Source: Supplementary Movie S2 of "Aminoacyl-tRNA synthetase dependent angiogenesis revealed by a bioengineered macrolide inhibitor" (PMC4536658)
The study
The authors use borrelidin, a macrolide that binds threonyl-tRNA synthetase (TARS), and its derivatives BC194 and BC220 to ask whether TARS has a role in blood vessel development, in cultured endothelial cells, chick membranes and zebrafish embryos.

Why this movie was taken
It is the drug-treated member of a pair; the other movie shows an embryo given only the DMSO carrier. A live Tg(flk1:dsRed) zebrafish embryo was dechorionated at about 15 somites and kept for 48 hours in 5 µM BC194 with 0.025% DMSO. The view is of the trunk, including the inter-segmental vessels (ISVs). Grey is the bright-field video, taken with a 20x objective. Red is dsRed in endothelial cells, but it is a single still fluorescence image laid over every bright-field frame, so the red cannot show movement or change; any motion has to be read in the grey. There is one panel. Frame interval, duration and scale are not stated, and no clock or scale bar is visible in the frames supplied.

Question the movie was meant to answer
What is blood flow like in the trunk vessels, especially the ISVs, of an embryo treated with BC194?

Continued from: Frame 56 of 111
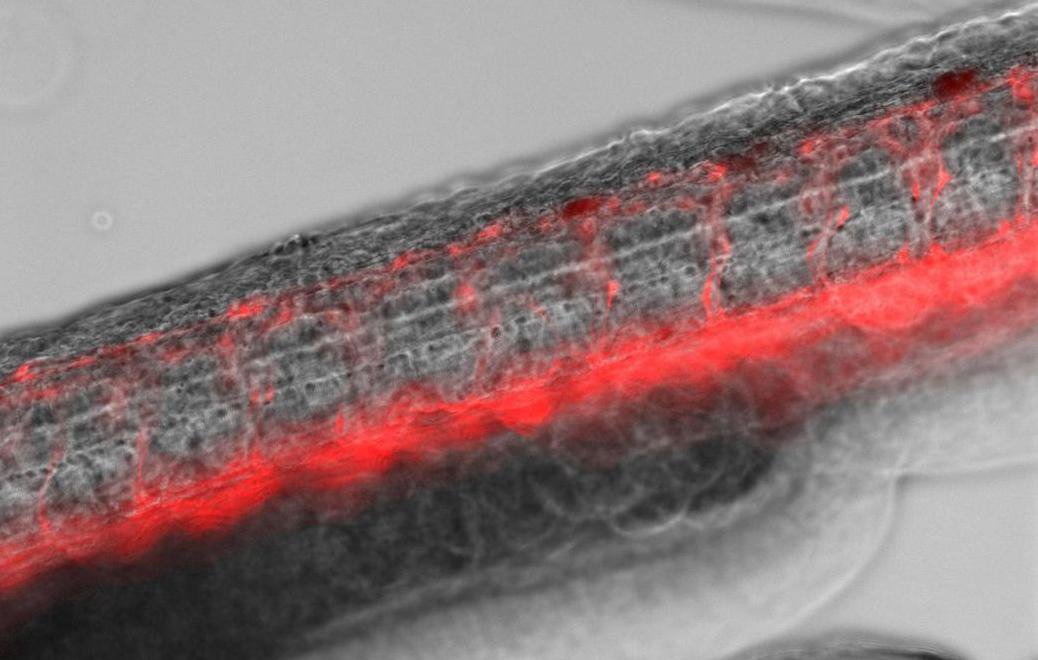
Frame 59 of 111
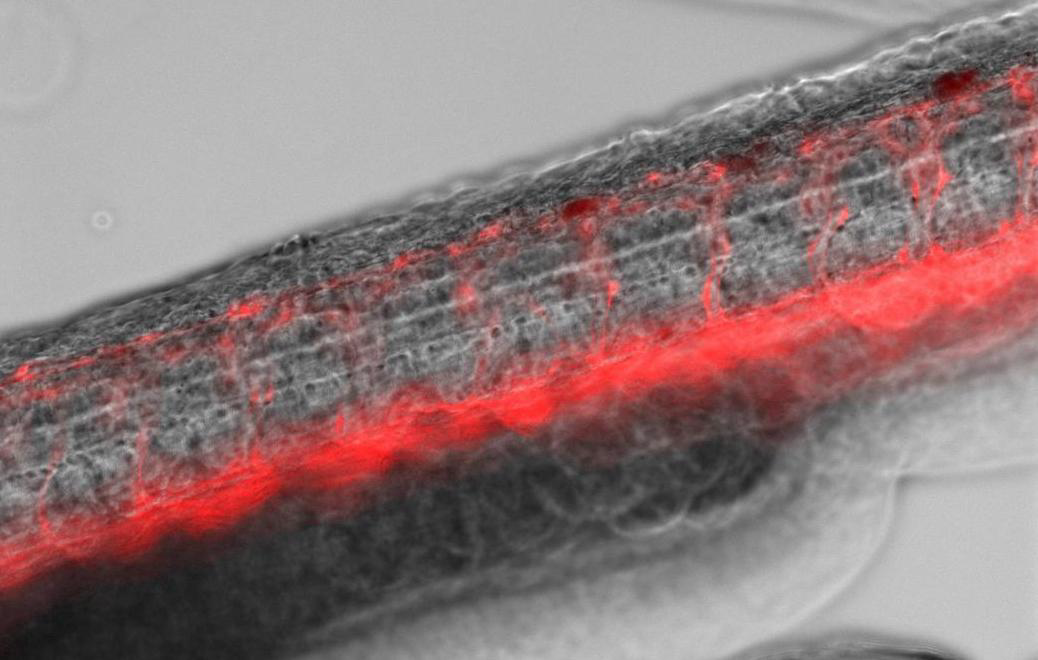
Blurred red cells finish their climb at the half-height position, come into focus at the DLAV and turn tailward, while the forked ISV passes only single cells and the tailmost ISV sends one more toward its dorsal end. The route from artery-like to vein-like ISV is continuous across this part of the DLAV.

The pattern along the body bears on whether BC194 merely slowed development. ISVs normally sprout in a head-to-tail wave, so under a simple delay the vessels nearer the head should be the most complete and best perfused. Here the ISVs toward the front of the view have carried only occasional cells, and none is climbing them now, while those near the tail carry repeated trains. That leans away from lateness alone. The forward vessels may lie partly out of focus, however, and unequal sharing of blood between open ISVs could produce the same contrast.

Venous blood continues headward in the axial tract.

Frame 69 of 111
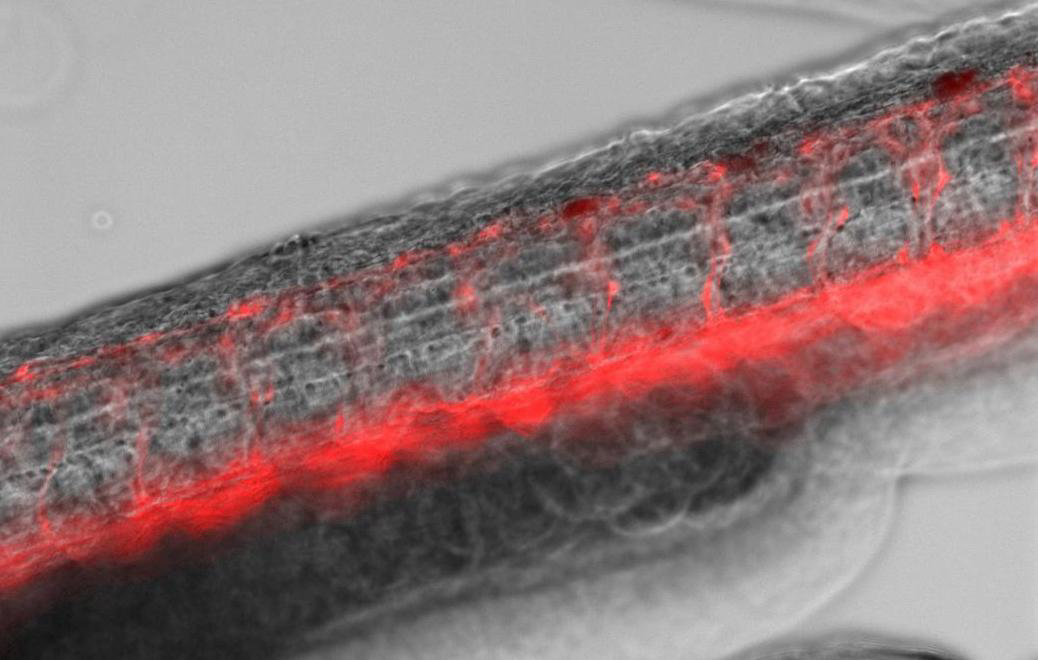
Arterial flow reaches farther forward in this interval. Toward its end red cells start up three ISVs above the yolk extension, two of them as blurred rings, while the tailmost ISV sends several cells dorsally. The forked ISV thins to single descending cells and a short gap, then fills again. In the ISV ahead of the full-length one the last cells move down and no new ones follow, so venous drainage there pauses when its feeder sends nothing. A round, dark-rimmed body beside the full-length ISV stays put outside the dsRed endothelium and is probably a tissue cell.

At 15 somites a zebrafish has made only about half of its roughly 30 somites, so the segments around and behind the vent probably formed under BC194. They look as orderly as those farther forward. That argues against a severe general translation block and fits vessels being more sensitive to the drug, although a partial block remains possible, because ISV sprouting and lumen growth may demand more new protein than segmentation does.

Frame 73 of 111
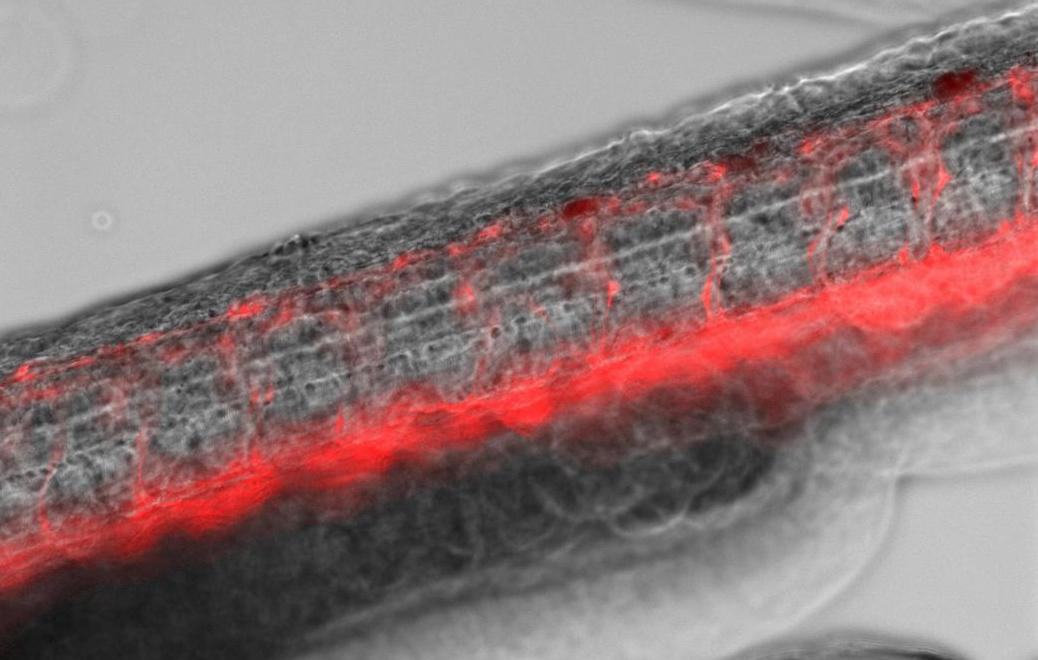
Red cells are moving in ISVs along most of the trunk. The front ISV delivers its cell to the dorsal side. A blurred cell creeps up an ISV just behind it, much more slowly, and others climb farther back. Near the tail a crowded row of cells advances tailward along the DLAV toward the forked ISV, which passes few cells for now. The range of speeds between neighbours suggests unequal lumen width or driving pressure.

The trunk muscle has not twitched in any interval so far, so the embryo was quiet or, probably, anaesthetised. Tricaine, a common fish anaesthetic, is itself used to slow the embryonic heart and reduce trunk flow (PMC6737902, PMC8977097), so slow passage in some ISVs need not come from BC194 alone. A DMSO-treated embryo handled in the same way would share that effect. The thin, uneven ISV endothelium is a separate matter, since brief anaesthesia would not build vessels that way.

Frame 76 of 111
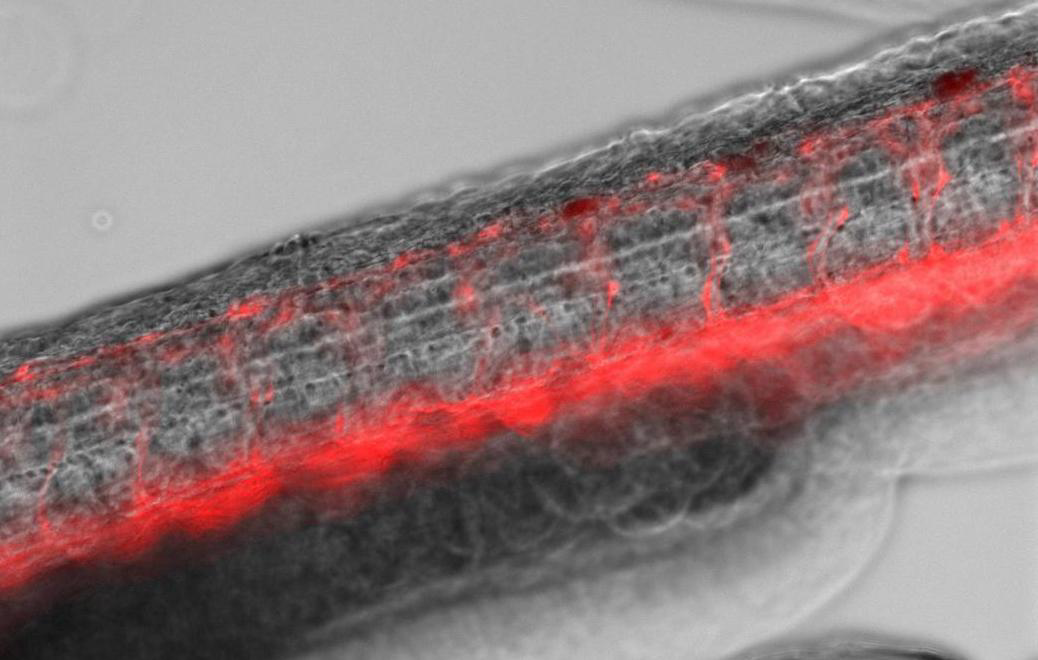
A packed row of red cells advances along the DLAV from the half-height position toward the fork, and single cells drop through the forked ISV into the vein. In step with this, a cell climbs the tailmost ISV from base to near its top within these few frames. A blurred cell sits low at the full-length position and begins to rise, so that ISV's supply has resumed after a pause.

Above the yolk extension a cell that had barely crept along one DLAV stretch since early in the movie starts to move tailward. Near-stasis there, with brisk flow elsewhere, points to a weakly driven link between ISVs, probably one with similar pressure at its two ends or a narrow lumen.

The faint oblique pale streak in the ventral axial tract lies within texture that moves headward, so it is more likely passing venous blood than a wall rocking in place. Forward movement in the vein implies a beating heart.

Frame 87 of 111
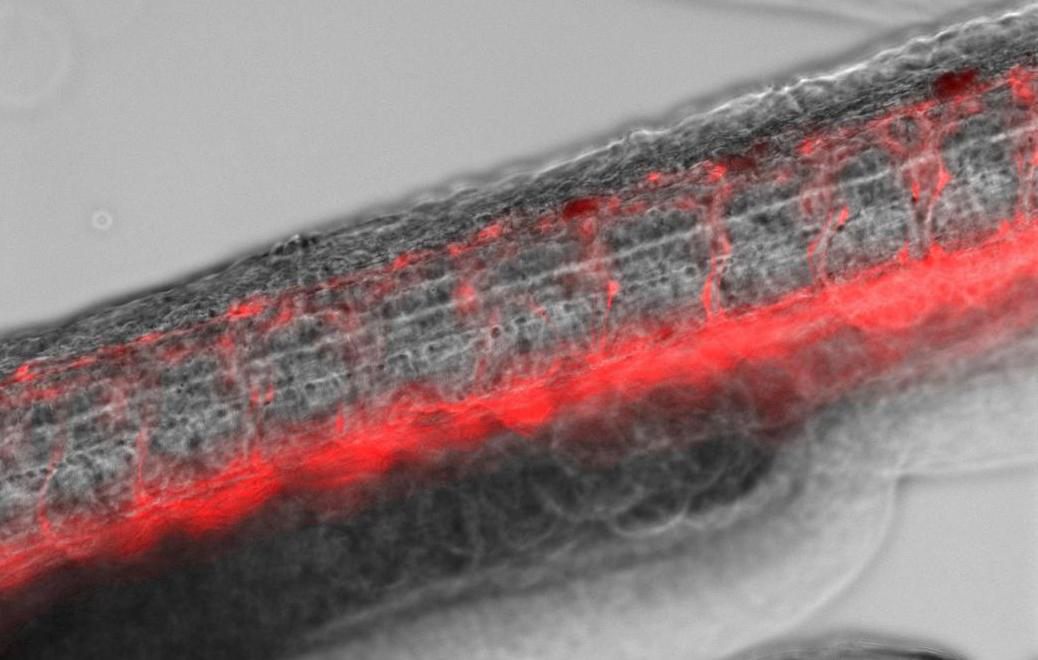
Traffic in the forked ISV rises again to a dense train, and every cell that can be followed goes down toward the vein without rocking to and fro. A blind sprout would trap or rock its cells, so this one-way passage shows a completed circuit. The full-length position delivers a cell to the DLAV, where it turns headward, and a cell climbs the front ISV.

The ISV just behind the front one behaves differently. Its single slow cell reaches the dorsal side and then stops at the DLAV, where it remains. The neighbouring DLAV stretch also carries blood only at a crawl. Lumen has opened along that ISV, so the weakness there probably lies in the dorsal link or in a lack of pressure difference across it.

In the dorsal part of the axial tract, where the aorta should lie, the texture has been changing in surges about seven frames apart, a likely heartbeat. Venous texture below continues headward.

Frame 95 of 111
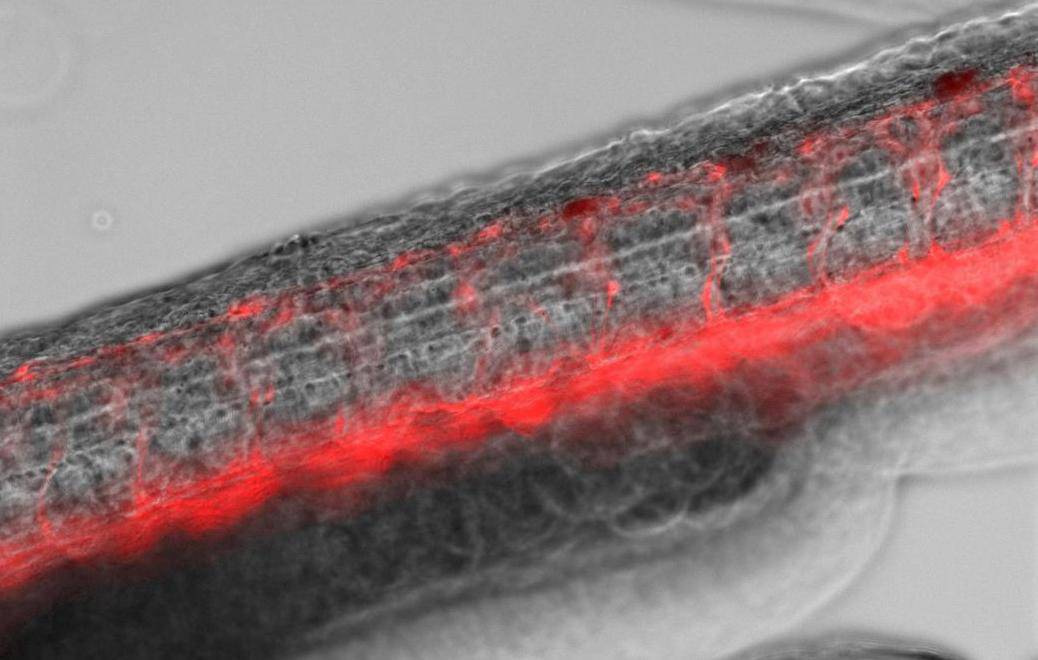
The forked ISV empties its train into the vein and then runs without cells, while the tailmost ISV sends up several more that have yet to arrive. The full-length position again lifts blurred cells, and cells entering the DLAV ahead of it reach the dorsal end of the next ISV, where they slow. Far forward, cells slide headward in the DLAV. The cell parked above the ISV behind the front one has not moved.

The strong axial dsRed beside thin ISVs suggests that BC194 spared the assembly of the main vessels more than later sprouting, and flow through the axial vein agrees. In other zebrafish embryos angioblasts are already gathering at the midline around 15 somites, when treatment began, whereas ISVs sprout afterwards. The contrast could reflect special sensitivity of angiogenesis, or simply the axial vessels' head start. Because several ISVs do carry cells, sprouting and lumen formation were at most partly impaired.

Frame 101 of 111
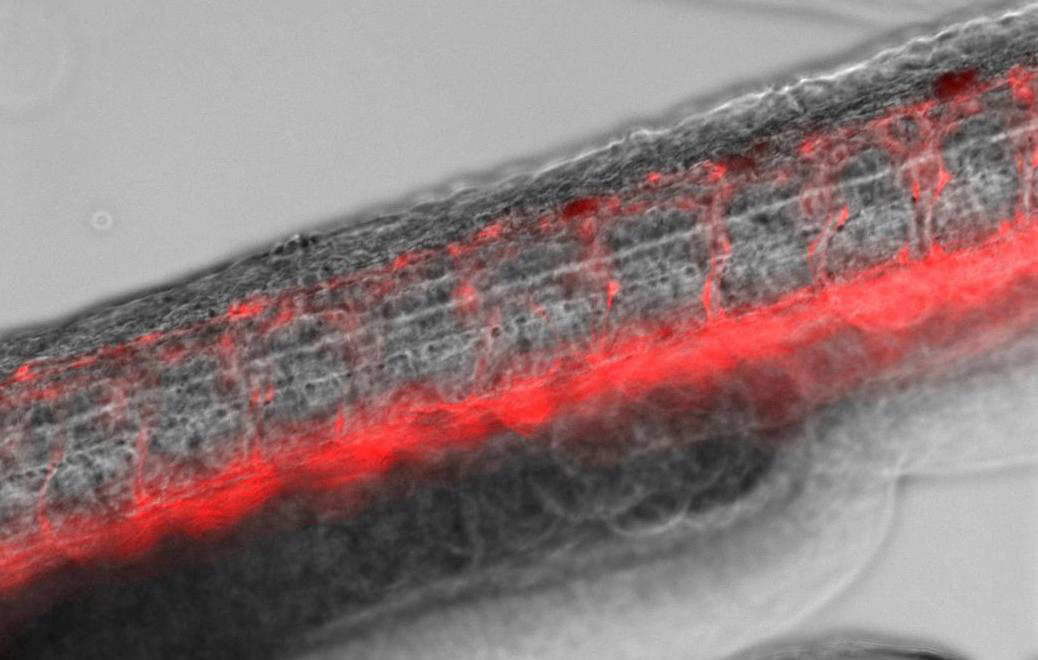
Fresh red cells enter the forked ISV from the DLAV and start down it, while several blurred cells climb the full-length position together. In the next ISV toward the head, a cluster has slowed near the dorsal end and moves down only gradually, so that vein-like vessel drains more slowly than the forked one. Farther forward, a cell reaches the top of another ISV, and the creeping cell in the weakly driven DLAV stretch comes to rest.

The dorsal side shows why patchy dsRed is a poor guide to perfusion. Dark, rounded bodies along the DLAV stay fixed and are probably pigment cells, which can mask endothelium beneath them. Red cells nevertheless cross DLAV stretches where the label is weak, so those links are open. True gaps may remain, notably between the full-length and half-height positions, where no cells cross and the two arterial streams turn away from each other. With opposing supplies, an open link there could also stand idle.

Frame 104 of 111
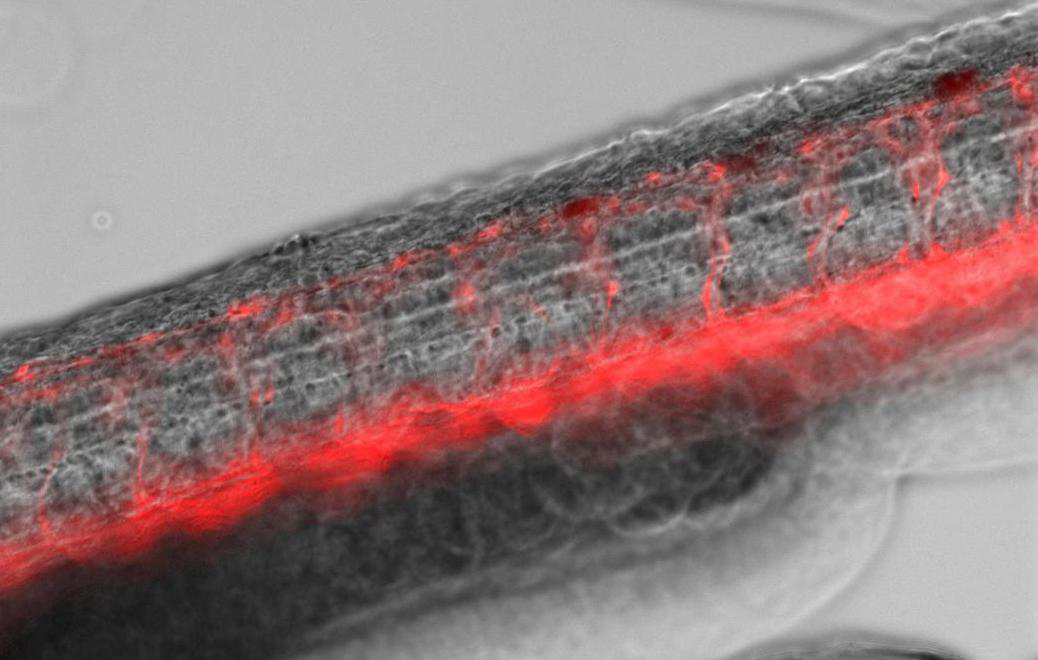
Blurred red cells climb the half-height position while two close groups descend the forked ISV, and a cell climbs the front ISV. Artery-like and vein-like ISVs are thus active together along the trunk. Between the sharp dsRed edges of the half-height segment itself there is still no focused cell, and the specks at its tip and at the fork stay put.

In the axial tract behind the yolk extension, the texture around and below the rounded ventral bulge shifts toward the head. The bulge is probably a widened part of the caudal vein or its early plexus, through which venous blood is passing rather than pooling. Some tissue beneath it may be hindgut or cloaca, but movement with a consistent headward direction fits blood better than gut wall.

The vein's traffic is the sum of what returns from the tail and from ISVs like the forked one, so its steadiness contrasts with the bursts seen in any single ISV.

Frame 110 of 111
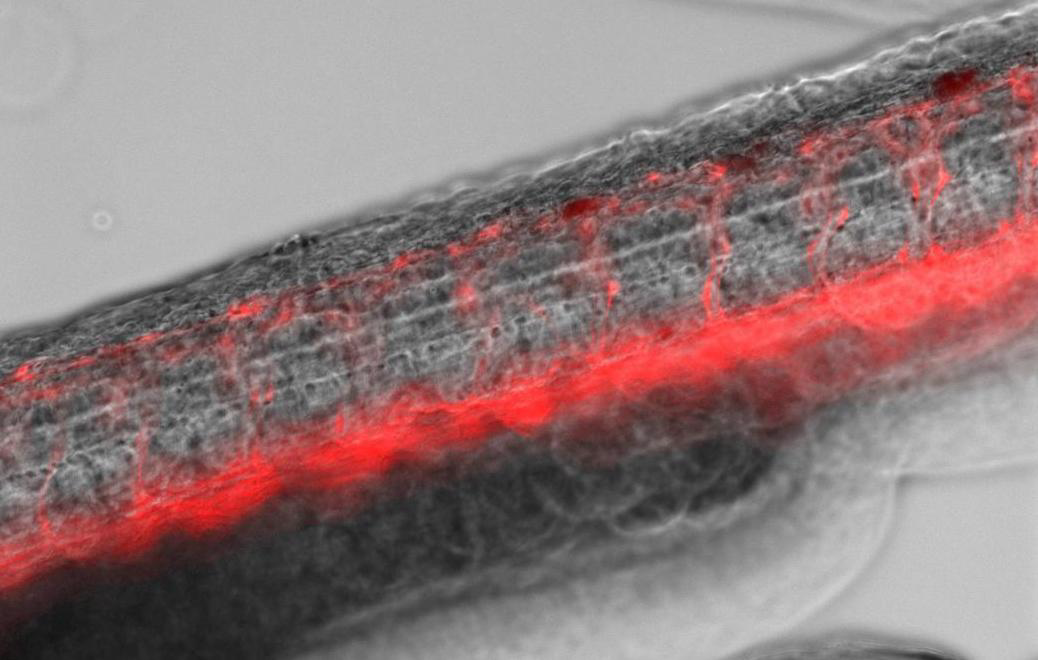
The ISVs remain in use. The forked ISV drains, stands briefly empty and takes new cells down. The tailmost ISV starts another cell upward, and the full-length position delivers cells to the DLAV, where they turn headward. In the next ISV the slow cluster finally works its way down. The cell parked above the ISV behind the front one still has not moved. The half-height segment keeps its sharp edges and speck, with no focused cell between them.

In the ventral axial tract the texture moves headward, as venous return should.

The movie therefore shows that ISVs built under BC194 can carry blood, though unequally and in bursts, with near-stasis in one forward DLAV stretch. A partial defect in lumen width, connection or driving pressure would fit, but uneven, intermittent ISV flow also occurs in normal embryos. Nothing here shows that TARS is the target responsible.

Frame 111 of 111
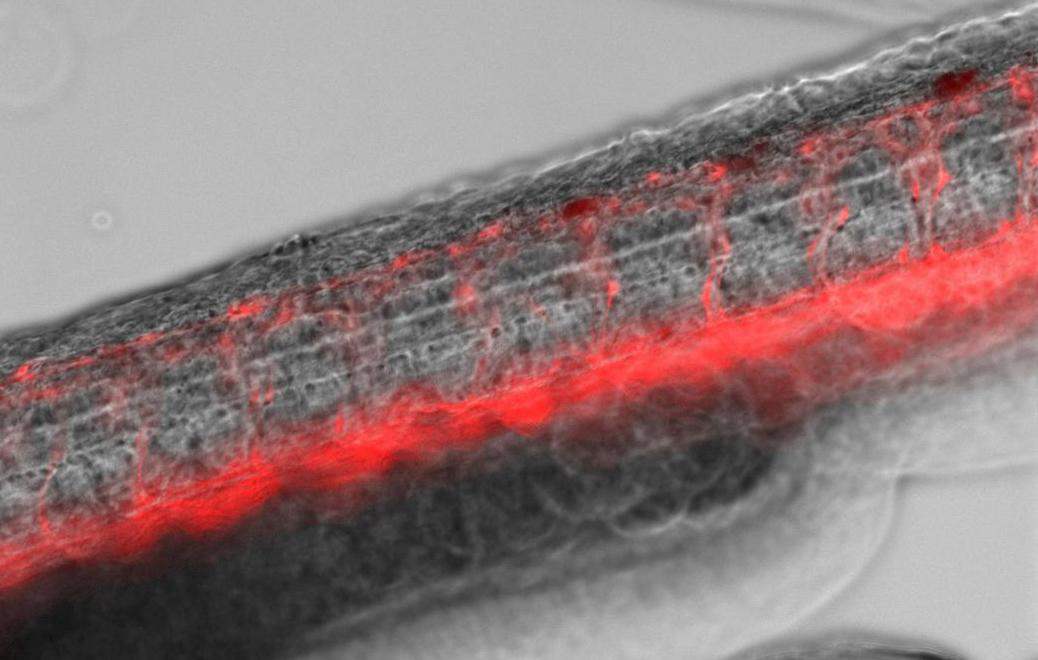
Flow continues in this last interval: a dark, elongated group of red cells moves farther down the forked ISV, while a cell rises in the lower half of the tailmost ISV. Neighbouring ISVs are thus carrying blood in opposite directions, out from the axial vessels and back to them, through a DLAV that links them.

In and beneath the ventral axial vessels behind the yolk extension the texture shifts headward, so the pale oblique streak and the loss of the ring-like outline are best read as venous blood moving past. A rocking vein wall or hindgut could add to the change, but is not needed to explain it.

The half-height segment remains the exception, with no focused cell between its dsRed edges. It could be a blind sprout left by BC194, or a vessel whose route continues out of focus. One frame step cannot decide.

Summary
In the zebrafish trunk, the heart should drive blood tailward through the aorta and back through the cardinal vein, with some passing through the ISVs and the DLAV. In this BC194-treated embryo the ISVs look thin and uneven (frame 1; the dsRed is a single still image), yet many carry red cells. Near the tail, cells climb the tailmost ISV and the half-height position, converge along the DLAV and descend a forked ISV to the vein, in dense trains (about frames 20 to 37 and 79 to 92) separated by near-empty gaps (frames 13 to 19 and 93 to 97). A second circuit runs up the full-length position, headward in the DLAV and down the next ISV. Farther forward, passages are rare: the front ISV carries cells up at about frames 25, 68, 82 and 101. One cell reaches the DLAV near frame 78 and stays there to the end. Texture in the ventral axial tract moves headward, as venous blood should, and the dorsal part changes in surges about seven frames apart, a likely heartbeat. The muscle stays orderly and does not twitch. Times can be given only as frame numbers.

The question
Blood flow persists in the trunk and in most ISV positions, but it is uneven and intermittent. Moving cells occur at eight of about ten ISV positions in view, one of them only once. Some are blurred, so they may run in opposite-side ISVs. The sharp half-height segment shows no focused cell from frame 1 to 111, and one forward DLAV stretch is nearly static. Venous flow is headward; aortic direction is only weakly resolved under the dense dsRed. In the paired DMSO movie, every ISV position in view shows moving cells and the aorta pulses strongly every five frames. Flow there looks more regular, although it too is intermittent in single ISVs. The slower surges under BC194 would mean a slower heart only if both movies share a frame rate, which is not stated. One embryo of each kind cannot show that BC194 caused the difference, nor that TARS is the responsible target.

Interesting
First, artery-like and vein-like ISVs form working circuits despite BC194 (for example frames 26 to 35). Sprouting, lumen opening and anastomosis were therefore not abolished; I am confident of the flow, not of how much the drug reduced it. Counting gata1-labelled red cells per ISV in many treated and DMSO embryos, at a known frame rate, would test this.

Second, the half-height segment lacks focused cells while blurred cells climb beside it. It may be a blind sprout beside a perfused opposite-side ISV, or one vessel bending out of focus; confidence is low. Confocal stacks with injected fluorescent dextran would show its lumen and route.

Third, the muscle segments look orderly, including those that probably formed under BC194, while the ISVs look uneven. BC194 has much weaker affinity for TARS's threonine site than borrelidin yet keeps anti-angiogenic activity (PMC11088916), so vessels may depend on a TARS role beyond charging. Sprouting may instead need more new protein. I am moderately sure of the contrast, not its cause. Puromycin labelling of both tissues, and rescue with borrelidin-resistant TARS, would test this.

